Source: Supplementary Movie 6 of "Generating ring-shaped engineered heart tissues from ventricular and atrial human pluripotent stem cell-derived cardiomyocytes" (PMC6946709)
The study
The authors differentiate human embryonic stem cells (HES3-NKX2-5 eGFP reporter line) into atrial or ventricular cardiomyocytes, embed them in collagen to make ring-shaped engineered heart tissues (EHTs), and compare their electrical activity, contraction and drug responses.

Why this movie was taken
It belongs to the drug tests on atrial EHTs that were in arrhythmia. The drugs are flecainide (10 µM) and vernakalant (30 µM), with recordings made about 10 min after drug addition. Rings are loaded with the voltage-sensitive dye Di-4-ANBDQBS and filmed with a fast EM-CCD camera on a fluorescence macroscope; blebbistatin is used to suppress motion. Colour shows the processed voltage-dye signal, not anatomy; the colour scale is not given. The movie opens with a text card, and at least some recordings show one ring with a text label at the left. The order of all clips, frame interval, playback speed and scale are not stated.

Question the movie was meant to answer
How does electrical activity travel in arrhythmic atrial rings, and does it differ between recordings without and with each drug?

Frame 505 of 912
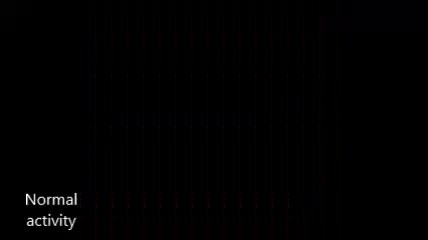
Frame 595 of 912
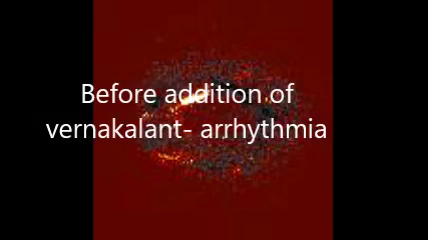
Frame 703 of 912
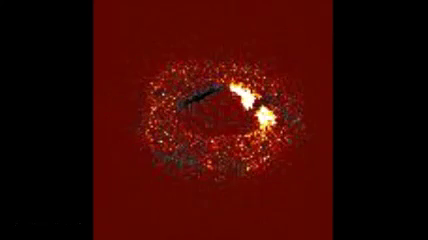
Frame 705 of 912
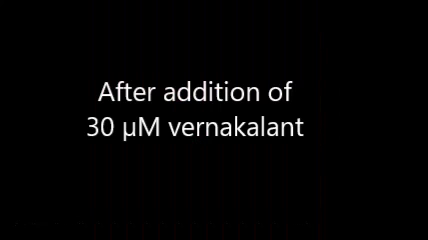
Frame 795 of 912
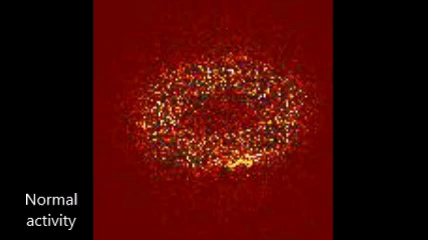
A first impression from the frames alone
Two rates coexist in one atrial ring, with the lower half following at a non-integer ratio to the shoulder. Seen: the right shoulder re-fires every 9-10 movie frames (strong at 599 and 703), while the lower half lights broadly only about every 33 frames (around 625 and 651, with a third episode later). The first lower episode grows both ways from a small bottom patch. The ratio is about 3.5, so it is not a clean 2:1 or 3:1 block. Established: a fast source can drive neighbouring tissue with intermittent or Wenckebach-like block, and two weakly coupled sources can run dissociated. Inference: this small ring may hold either a fast driver with exit block that alternates between 3:1 and 4:1, or a second, slower source protected from the first. The background does not describe regional dissociation.

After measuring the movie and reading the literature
Part of an arrhythmic ring skips most beats
In one recording of one lab-grown human atrial muscle ring in arrhythmia, the right shoulder fires twelve times while a small core of the lower wall lights strongly only three times; the cause is not known.

The tests that would settle the cause could not be run: there are no raw traces, no view of the back of the ring, no longer record and no perturbation. What follows rests on one recording of one ring with three slow events.

In that ring, before vernakalant, the right shoulder fires twelve times, about every 9.45 movie frames, and each beat runs along the upper inner wall to the left. A core of the lower wall, averaged, rises strongly three times, 32.2 and 33.3 frames apart. The first reader's ratio of about 3.5 therefore stands. By small blocks the count is less clean: 16 of 24 give exactly three events at half-maximum, 11 of 24 at a lower threshold. Between events the core is quiet in places but not everywhere; the block median is 0.38 of peak, and a weak fast residue remains.

The stated extent is wrong. Most lower-half pixels carry some fast rhythm. The outer edge strip, left-lower corner and right arm follow it, and only 2 of 8 left-lower body blocks show the three-event pattern. The edge strip is thin enough to be partly motion.

The slow events resemble activations at the same sites in the post-drug recording, when the ring has one rate almost throughout. This favours a voltage signal, though tissue movement and upward brightness drift are not excluded. The split is not in every clip: the flecainide ring and three Movie 4 clips show one rate. One other ring, Movie 5 EHT2, shows a milder split, 9.15 against about 10.3 frames, in both halves of its clip.

The mechanism is inferred. I lean to intermittent entry of fast waves, because the first active region differs between episodes 1 and 3. Against it, the intervals do not fit fixed-delay 3:1/4:1 block, no progressive delay was shown, and the link to the neighbouring edge beat holds in only two of three episodes. A protected slow source or hidden back-surface waves remain possible.

The paper reports multiple re-entrant waves, and its reply mentions lines of block; Fig. 5b gives one time per site for what appears to be this ring. Nearest opened work is intermittent regional block in paced human atrial monolayers, with frequency domains in sheep atria. What is new is only the setting: a spontaneous rhythm in a three-dimensional engineered ring.

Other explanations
1) Protected slow source in the lower wall (about 20%). For: near-equal intervals; drifting shoulder phase; two-way spread in episode 1. Against: first region moves between episodes 1 and 3; post-drug beats begin at the right shoulder; two intervals cannot show independence, and two events span 6.9 cycles, close to a 7:2 lock. 2) Unseen waves on the back or in depth, or several spiral waves (about 15%). For: thick tissue seen from one face; paper reports multiple rotors. Untestable here. 3) Motion, focus or display processing (about 20%). For: only 5 µM blebbistatin; bright thin rim lines; whole-ring brightness drifts upward and the top body also correlates weakly with the slow trace; dark pixels rise slightly with it at the left end and inner rim, so a small opposite-sign component exists; fast lower signal is confined to a 4-12 px strip, so that part may be motion. Against: slow signal fills the body and resembles post-drug activation; strip phase shifts smoothly along the wall. The post-drug match is supportive, not proof, since normal beats can move tissue too. 4) Sampling alias: unlikely, as the core stays up for several decoded frames per event; even frames could not be checked.

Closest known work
Nearest opened: PMC6610482 (passages): atrial-like hiPSC-CM monolayers paced at 6-7 Hz show intermittent regional block and 2:1 block on optical mapping. Same: part of human stem-cell atrial tissue fails to follow a fast rhythm. Differs: flat, patterned, externally paced. PMC3465829 (opened, passages; review): fast rotors in sheep atria with sharply bounded dominant-frequency domains; same principle, whole organ. PMC6946709 (source): multiple re-entry and lines of block, no regional rates. PMC7979815 opened, find terms had no match. Search hits only, not opened: PMC5509676, PMC7031392, PMC6294072, PMC7979785. What is left as new: an unpaced, three-dimensional engineered ring, with a roughly 3.4:1 split in 1 ring and a milder one in another.

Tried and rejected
Whole lower half slow: rejected. Bottom follows every beat weakly: true at edge strip and right arm; in the core only a small residue. Slow signal as pure edge motion: not favoured, not excluded. Fixed-delay 3:1/4:1 alternation: intervals do not fit. Split as a feature of all processed clips: absent in the flecainide ring and Movie 4 clips. Edge-to-core timing as evidence of entry: 2 of 3 episodes, weak. Conversion to ms: no reliable frame interval, none claimed.

